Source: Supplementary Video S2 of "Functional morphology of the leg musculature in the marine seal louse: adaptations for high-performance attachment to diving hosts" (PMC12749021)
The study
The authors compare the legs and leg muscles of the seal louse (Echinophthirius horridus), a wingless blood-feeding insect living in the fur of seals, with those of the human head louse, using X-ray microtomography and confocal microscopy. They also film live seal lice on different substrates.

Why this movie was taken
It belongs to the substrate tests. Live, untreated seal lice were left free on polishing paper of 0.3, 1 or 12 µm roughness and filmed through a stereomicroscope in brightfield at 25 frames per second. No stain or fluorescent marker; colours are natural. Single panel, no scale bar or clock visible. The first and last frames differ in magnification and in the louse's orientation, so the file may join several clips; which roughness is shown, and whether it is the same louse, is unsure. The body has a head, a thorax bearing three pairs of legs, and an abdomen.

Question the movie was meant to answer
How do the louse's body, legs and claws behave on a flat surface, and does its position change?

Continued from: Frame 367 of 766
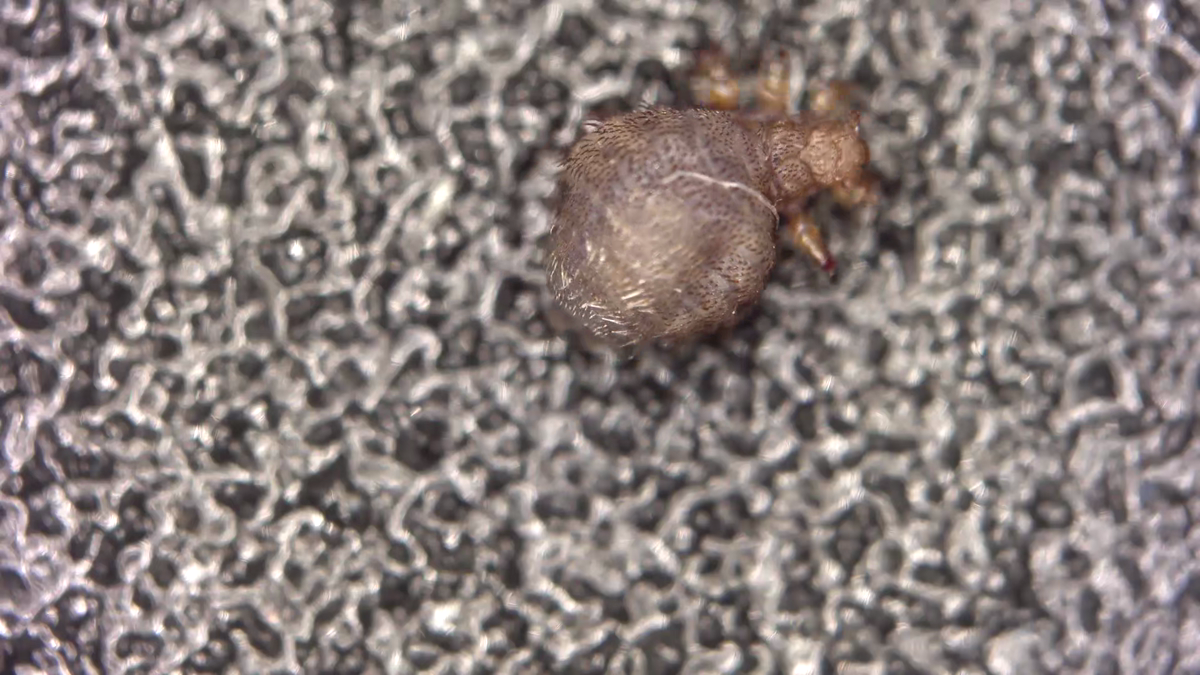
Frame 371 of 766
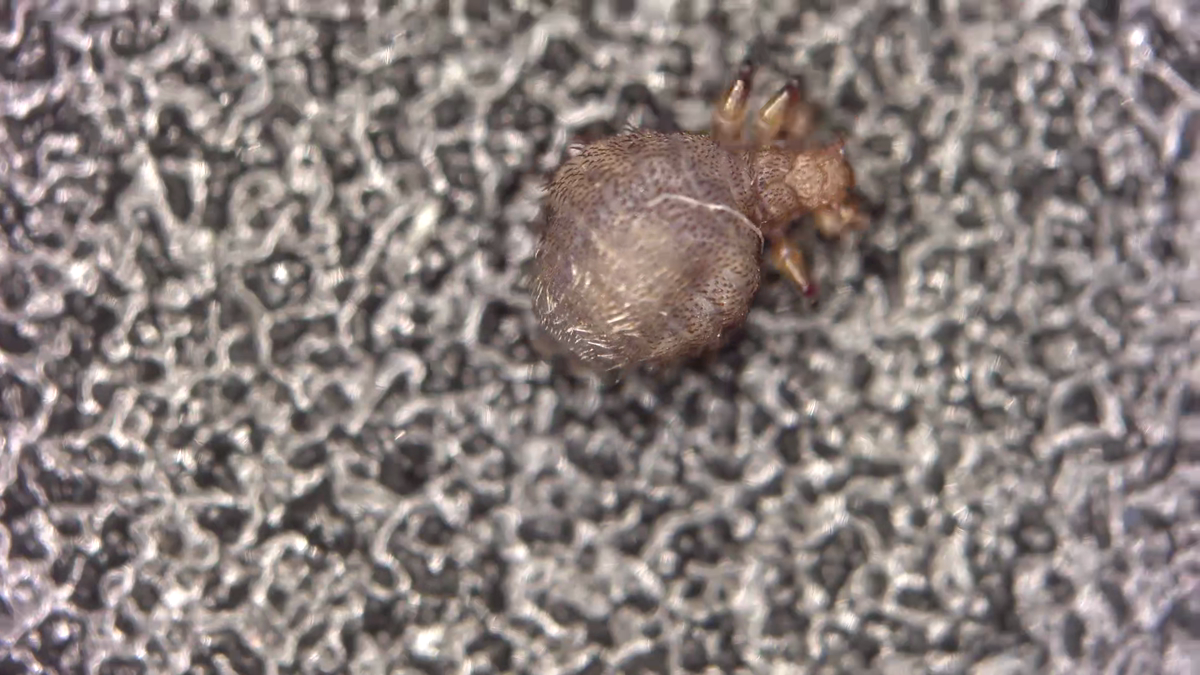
The louse makes a fast recovery swing with its left legs but gains no ground in these 0.16 s. Its body seems to slide sideways, but the paper's relief shifts by the same amount, so the paper or camera was moved. The short advance of the last interval has therefore paused.

The three left legs, which were spaced along the thorax, come together. The two rear ones, probably hind and middle, swing forward and straighten outward, bringing their dark tips, probably the claws, into view, while the foreleg draws back from beside the head and largely disappears behind them. The swing is nearly over within 0.08 s, as with the earlier quick stroke. The speed and the lack of thrust suggest that these legs were free and reaching for new purchase rather than pulling. The stretched right middle leg keeps almost the same place on the paper, so it may be bracing the body, although the abdomen's weight and friction could hold it too. The swing coincides with the jolt, so a reaction to vibration is possible, as is the next step of the reach-and-pull cycle.

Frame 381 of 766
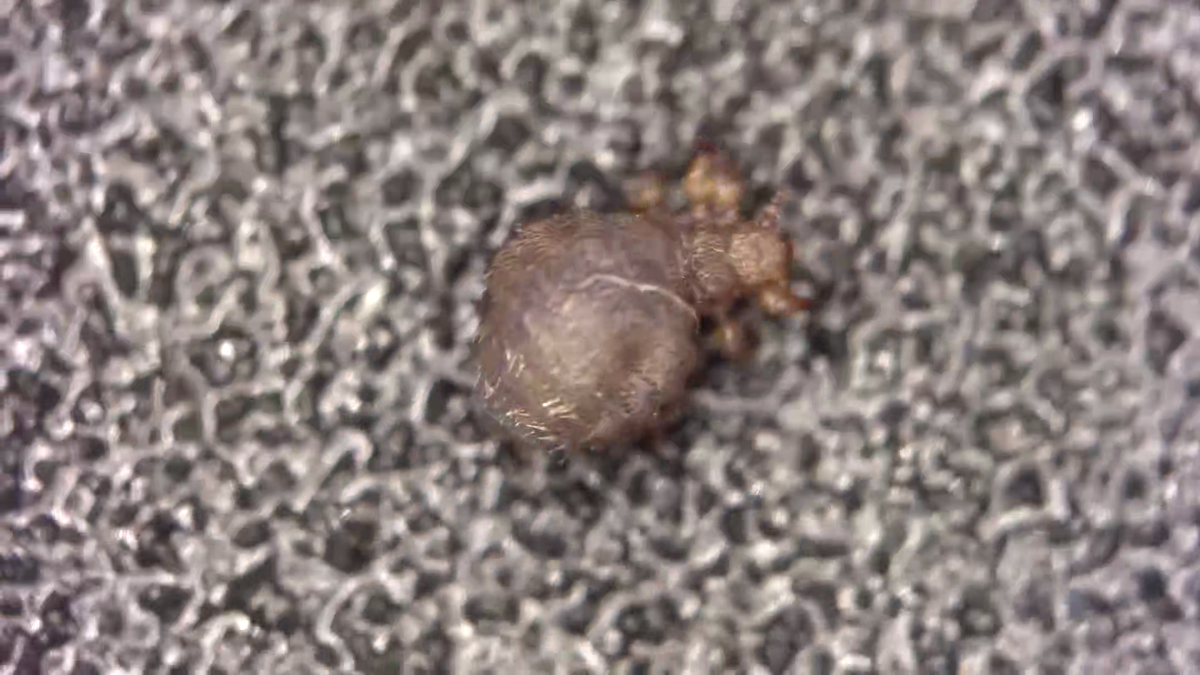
The louse draws in legs on both sides of its thorax, and it walks no distance forward in these 0.4 s. The two left legs, outstretched at first, fold back and become shorter in view. By the end one is held behind the other, near the abdomen's shoulder. The right middle leg also folds, and its dark claw tip is lost from view. Most of this happens within about 0.12 s, as the picture blurs, so some shortening may be legs tilting downward.

The right leg starts to fold just before the paper moves again, and the left legs fold as it moves. Flexor muscles probably pull the legs in together, either as a failed power stroke or as a crouch in response to disturbance. The paper carries the louse along, but by the end the whole body sits roughly 3% of body length farther back on it. That small slip fits legs that had been bracing the body and let go, though the jolt alone could have rocked it. The abdomen's weight and friction probably limit the slide. The head, thorax and abdomen keep their alignment, so the louse makes no new turn.

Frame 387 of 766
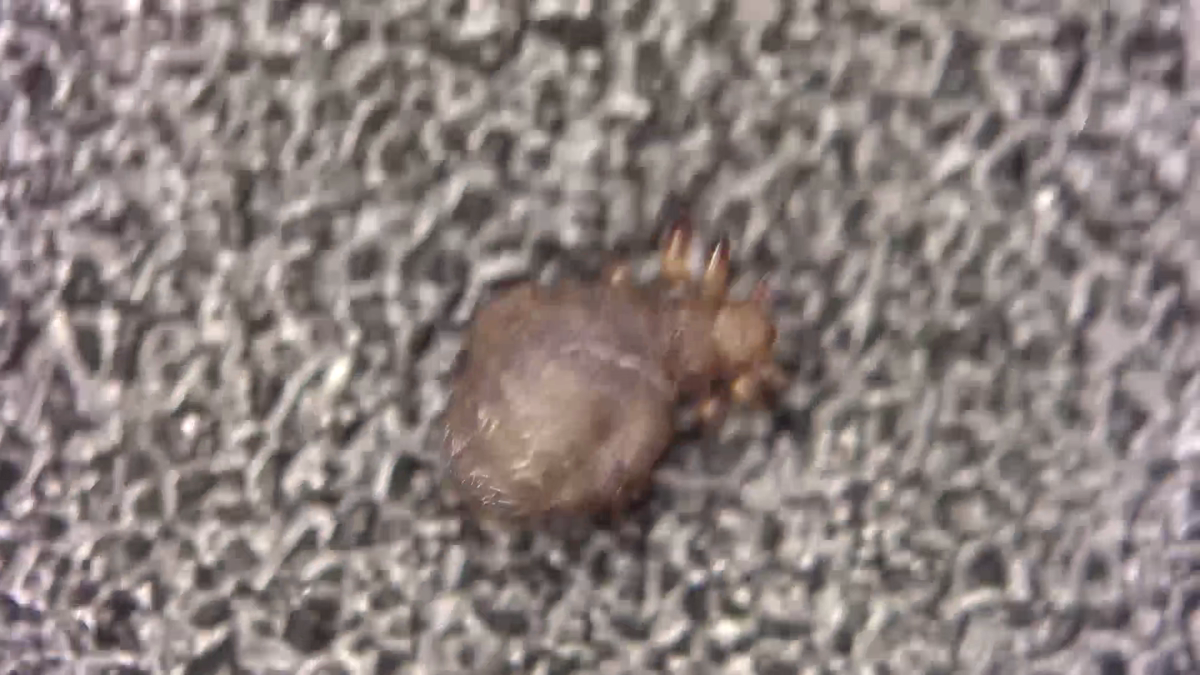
The louse ends its tuck and reopens two left legs, and its forebody recovers the little ground just lost. The legs, overlapped and folded beside the thorax at first, come to lie side by side within about 0.08 s. They then spread into two nearly parallel shafts whose dark tips, probably the claws, point away from the body. On the other side, the foreleg's dark tip draws in under the head, while the leg behind it stays folded.

The left legs start to separate before most of the paper's abrupt shift, so that shift did not trigger the movement, though an earlier vibration could have. A brief tuck followed at once by extension fits a failed stroke and a new reach better than a lasting defensive crouch. While the paper carries the louse along, the head and thorax move forward on it by about 5% of body length and the abdomen by less, leaving the louse about where it was before the tuck. The extending legs might have helped, but the body could simply have rocked back after the jolt. The louse gains no net ground.

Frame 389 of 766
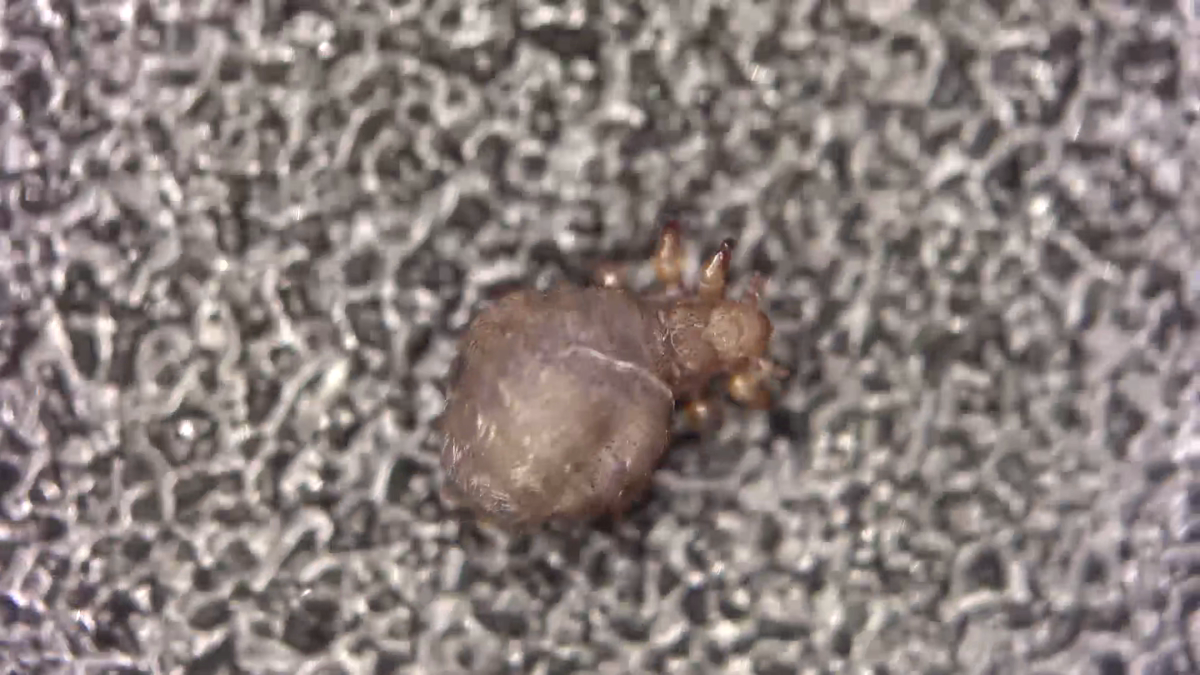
The louse holds its new reach and takes no step in these 0.08 s. Its head, thorax and abdomen keep their places on the paper, apart from a slight shift they share with it. The two extended left legs splay a little more, their tips moving apart by roughly 5% of body length, which is probably the end of the reopening that followed the tuck. With no pull on the body yet, the legs may be feeling for purchase or still unloaded.

Sharper focus, not a change in the animal, now shows that dark colour is confined to the tips of these legs, beyond paler amber shafts. Such darkening in insects often marks heavily tanned, hard cuticle, as would suit a claw that clamps hair. The abdomen, by contrast, looks wrinkled and weakly tanned, in keeping with its earlier stretching and bending. The amber knob at its left shoulder is probably the folded hind leg, so whether that leg pushes is still unresolved.

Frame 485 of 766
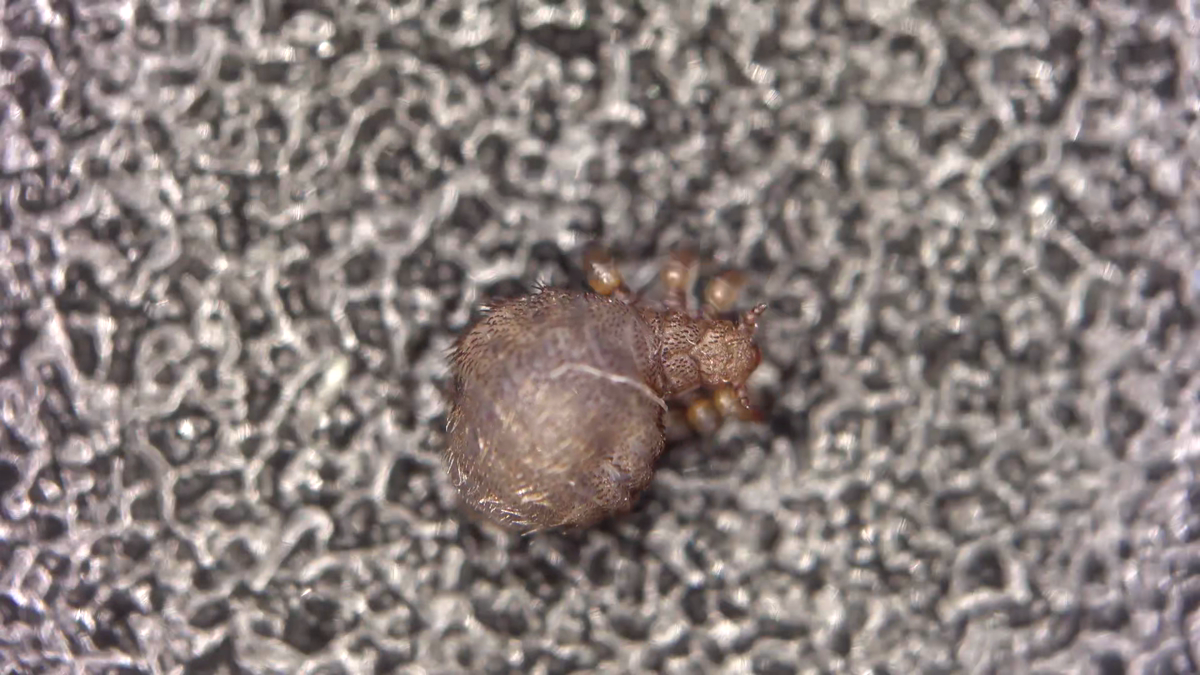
The louse keeps stepping vigorously for about 3.8 s but walks no distance forward, and even slips back by about 3% of body length. Its left legs spread, bunch beside the thorax, spread, bunch again and reopen. Its head and thorax drift about 7% of body length toward its right, and the head turns about 15° the same way. Most of this follows the first bunching, so left-leg strokes may be pushing the forebody round and sideways.

The knob at the left shoulder does unfold into the hind leg, as suspected. It swings forward with the other left legs and back again. During the second bunching the abdomen itself slides about 2% to the right within about 0.3 s, so the gathered legs, perhaps including this hind leg, can nudge it sideways, but they bring no advance. The left foreleg at one point reaches beside the head, and a right leg stretches outward and folds again. The claws probably slip or stay unloaded while the abdomen's friction resists, though contact is still unseen.

Sharper focus shows segmented antennae at the head's front corners, so the dark tip earlier assigned to the right foreleg under the head may have been an antenna.

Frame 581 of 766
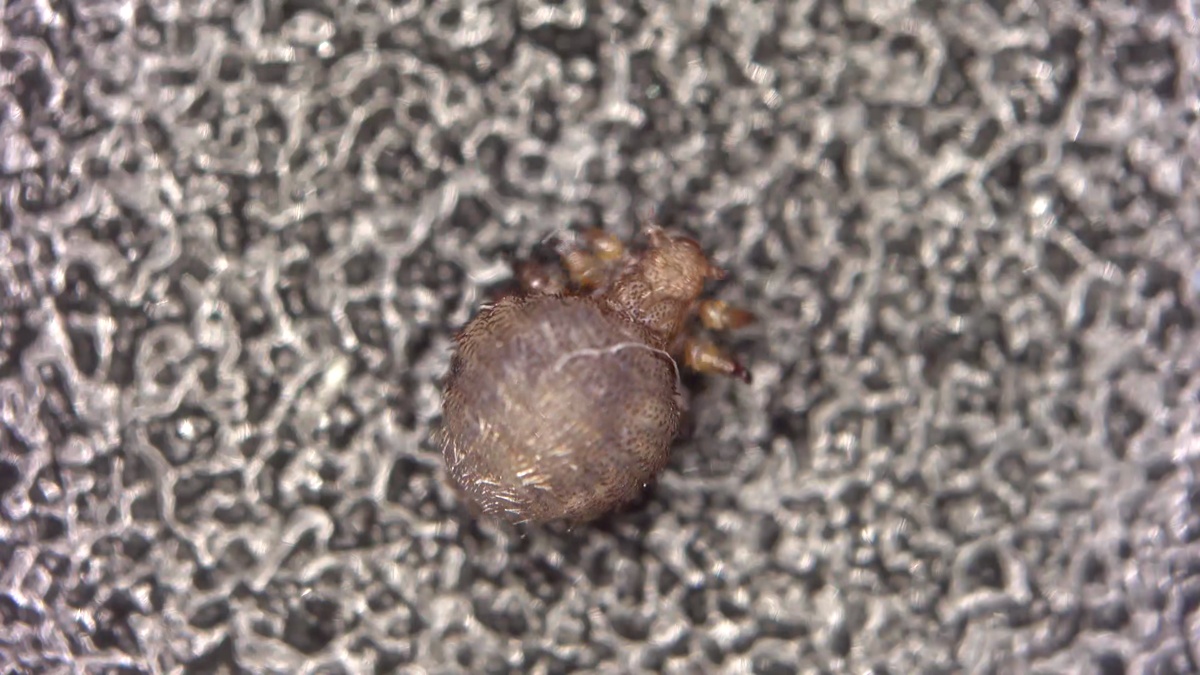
The louse reverses its heading, turning its forebody about 50° to its left on the unmoved paper without walking forward. For the first 1.4 s it mainly steps: the left hind leg stretches out and swings forward beside the middle leg, and a right leg unfolds to show its dark claw. The turn then takes about 2 s. As it starts, the whole abdomen shifts toward the louse's left by about 5–7% of body length within some 0.6 s, and a smooth, glossy lobe, probably the abdomen's tip, appears beyond the rear bristles. After that the abdomen's bulk stays nearly put while the head and thorax keep swinging and its front follows, ending about 20° farther left.

The two visible right legs, now on the outside, stay mostly extended, while the left legs reach and finally bunch on the inside. The right claw tips travel with the thorax, so they are not fixed pivots. The right middle leg is drawn in and angled down at the initial sideways shift, so it or hidden legs may push the body over; inner left legs could then pull the forebody round, with the abdomen's friction as an anchor. The bulge on the abdomen's right flank smooths out, as expected if soft cuticle compressed by the earlier right bend is released. Lagging rotation appears in both turning directions, so the legs can reorient this body more readily than they propel it.

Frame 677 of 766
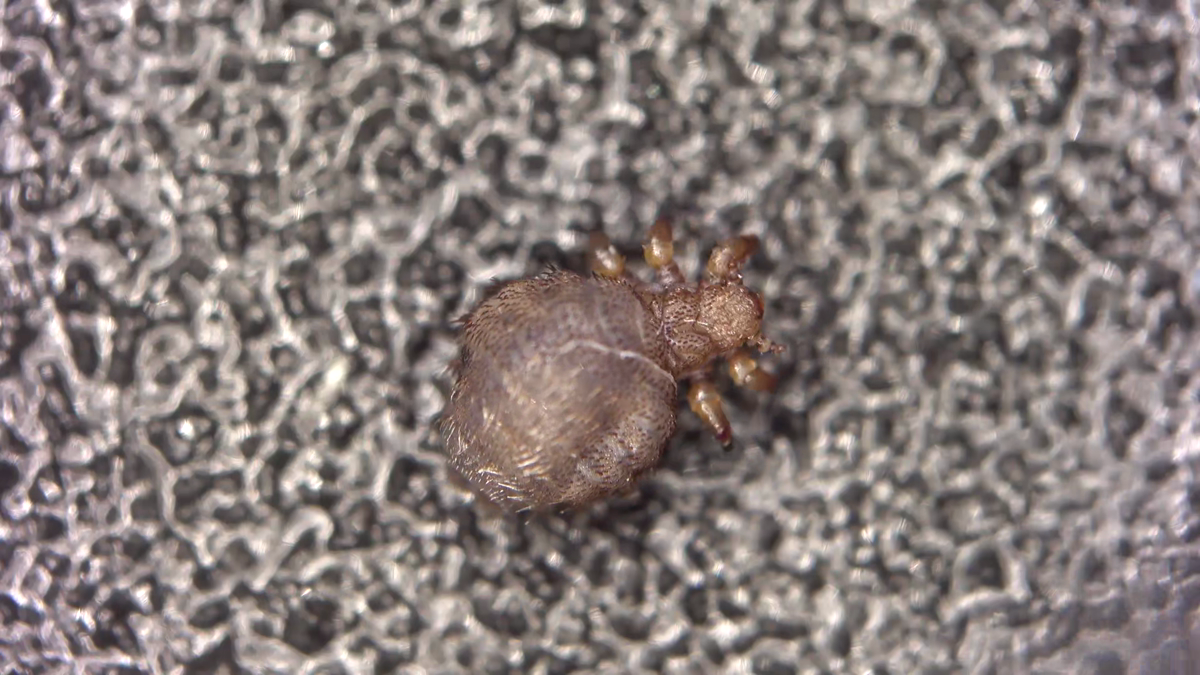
The louse swings back toward its right, undoing most of its last left turn without walking forward. Over about 3.8 s its head and thorax rotate by roughly 30–40° against the unmoved paper, mostly within the first 0.64 s. The front of the abdomen follows by only about 20°. Just after the fast phase the abdomen slides about 5% of body length toward the louse's left within half a second, then drifts back, so its bulk ends nearly where it began. The right flank bulges again, supporting the earlier idea that the bend squeezes its soft cuticle.

The bunched left legs have straightened outward by the end of that fast phase, so pushing by these outer legs is plausible. They then keep reaching and regrouping, with less further turning, and end fanned out separately. The right foreleg reaches with its dark claw showing, then folds beside the head. The right middle leg stays extended, but its tip moves rearward by about a fifth of body length, so it is no fixed pivot here. It may be pulling and slipping, or simply riding with the thorax. Continued stepping without advance again suggests poor purchase against the abdomen's drag.

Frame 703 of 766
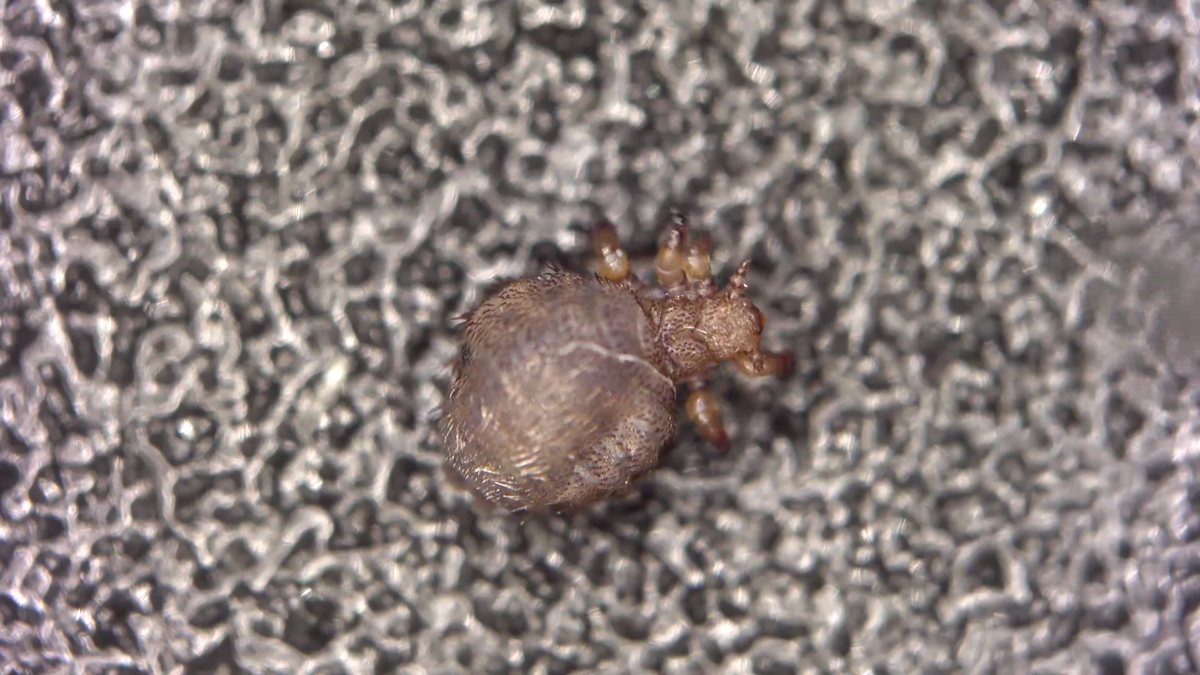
The louse takes another set of steps without walking, its legs on the two sides moving out of phase. Over the first half second or so its left foreleg draws back from beside the head, its tip moving rearward by about 15% of body length and uncovering the left antenna. The head shows no advance, only a slight drift toward the louse's right, while the abdomen stays in place. This foreleg therefore probably slipped or was off the paper, since a gripping claw should have pulled the forebody forward.

The left middle leg straightens until its dark claw shows, then swings forward beside the foreleg within the last 0.16 s. Just before that swing, the right foreleg quickly reaches out past the head. One foreleg drawing back before its partner reaches forward fits the alternating leg rhythm of walking insects, though one cycle cannot establish it. The stepping pattern probably still works, then, and poor purchase is the likelier limit.

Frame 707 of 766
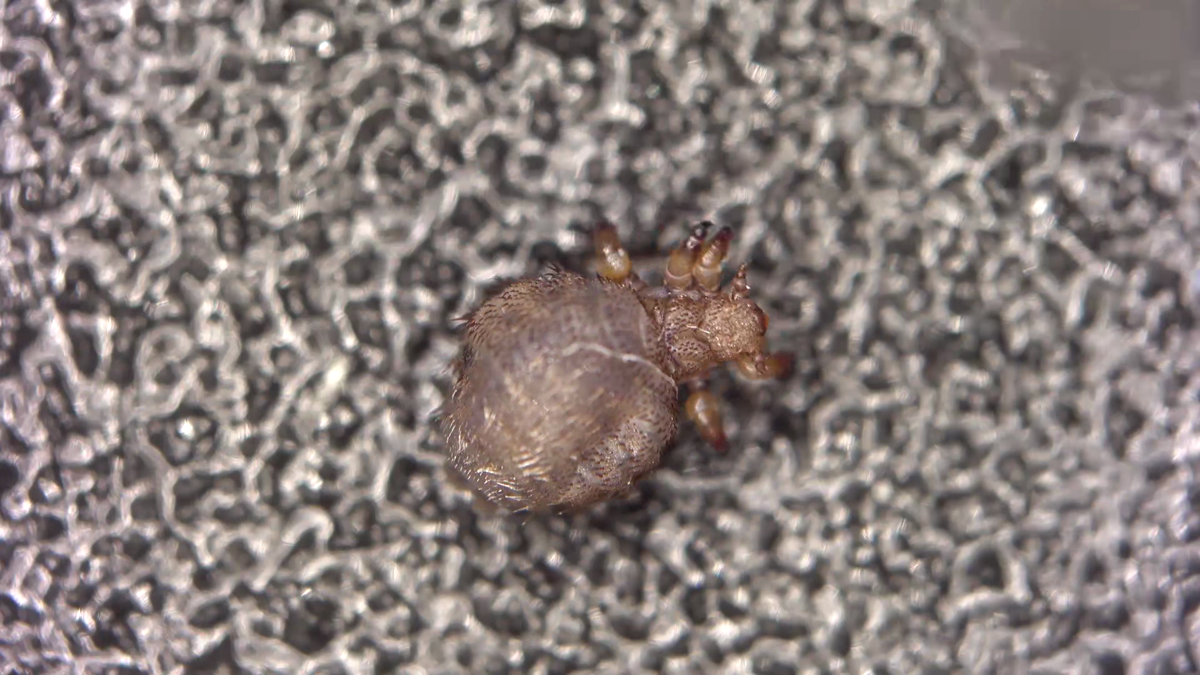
The louse swings its two front left legs forward in another fast recovery stroke, gaining no ground in these 0.16 s. The middle leg's dark tip moves forward by roughly a tenth of body length, mostly within the first 0.04 s. The foreleg swings forward too, its dark claw coming into view near the left antenna. The left hind leg and both visible right legs hold their poses, so this is a local reach rather than a whole-body stride. The head and abdomen stay in place on the paper, as expected if the moving legs are unloaded while weight, friction or hidden claws hold the body.

A blurred object, probably a tool above the paper, sweeps past ahead of the louse without visibly touching it. Its shadow or air movement could have prompted the reach, but similar swings occurred earlier without it, so the ongoing stepping rhythm explains this one equally well. The louse shows no tuck or turn that would mark a clear escape response.

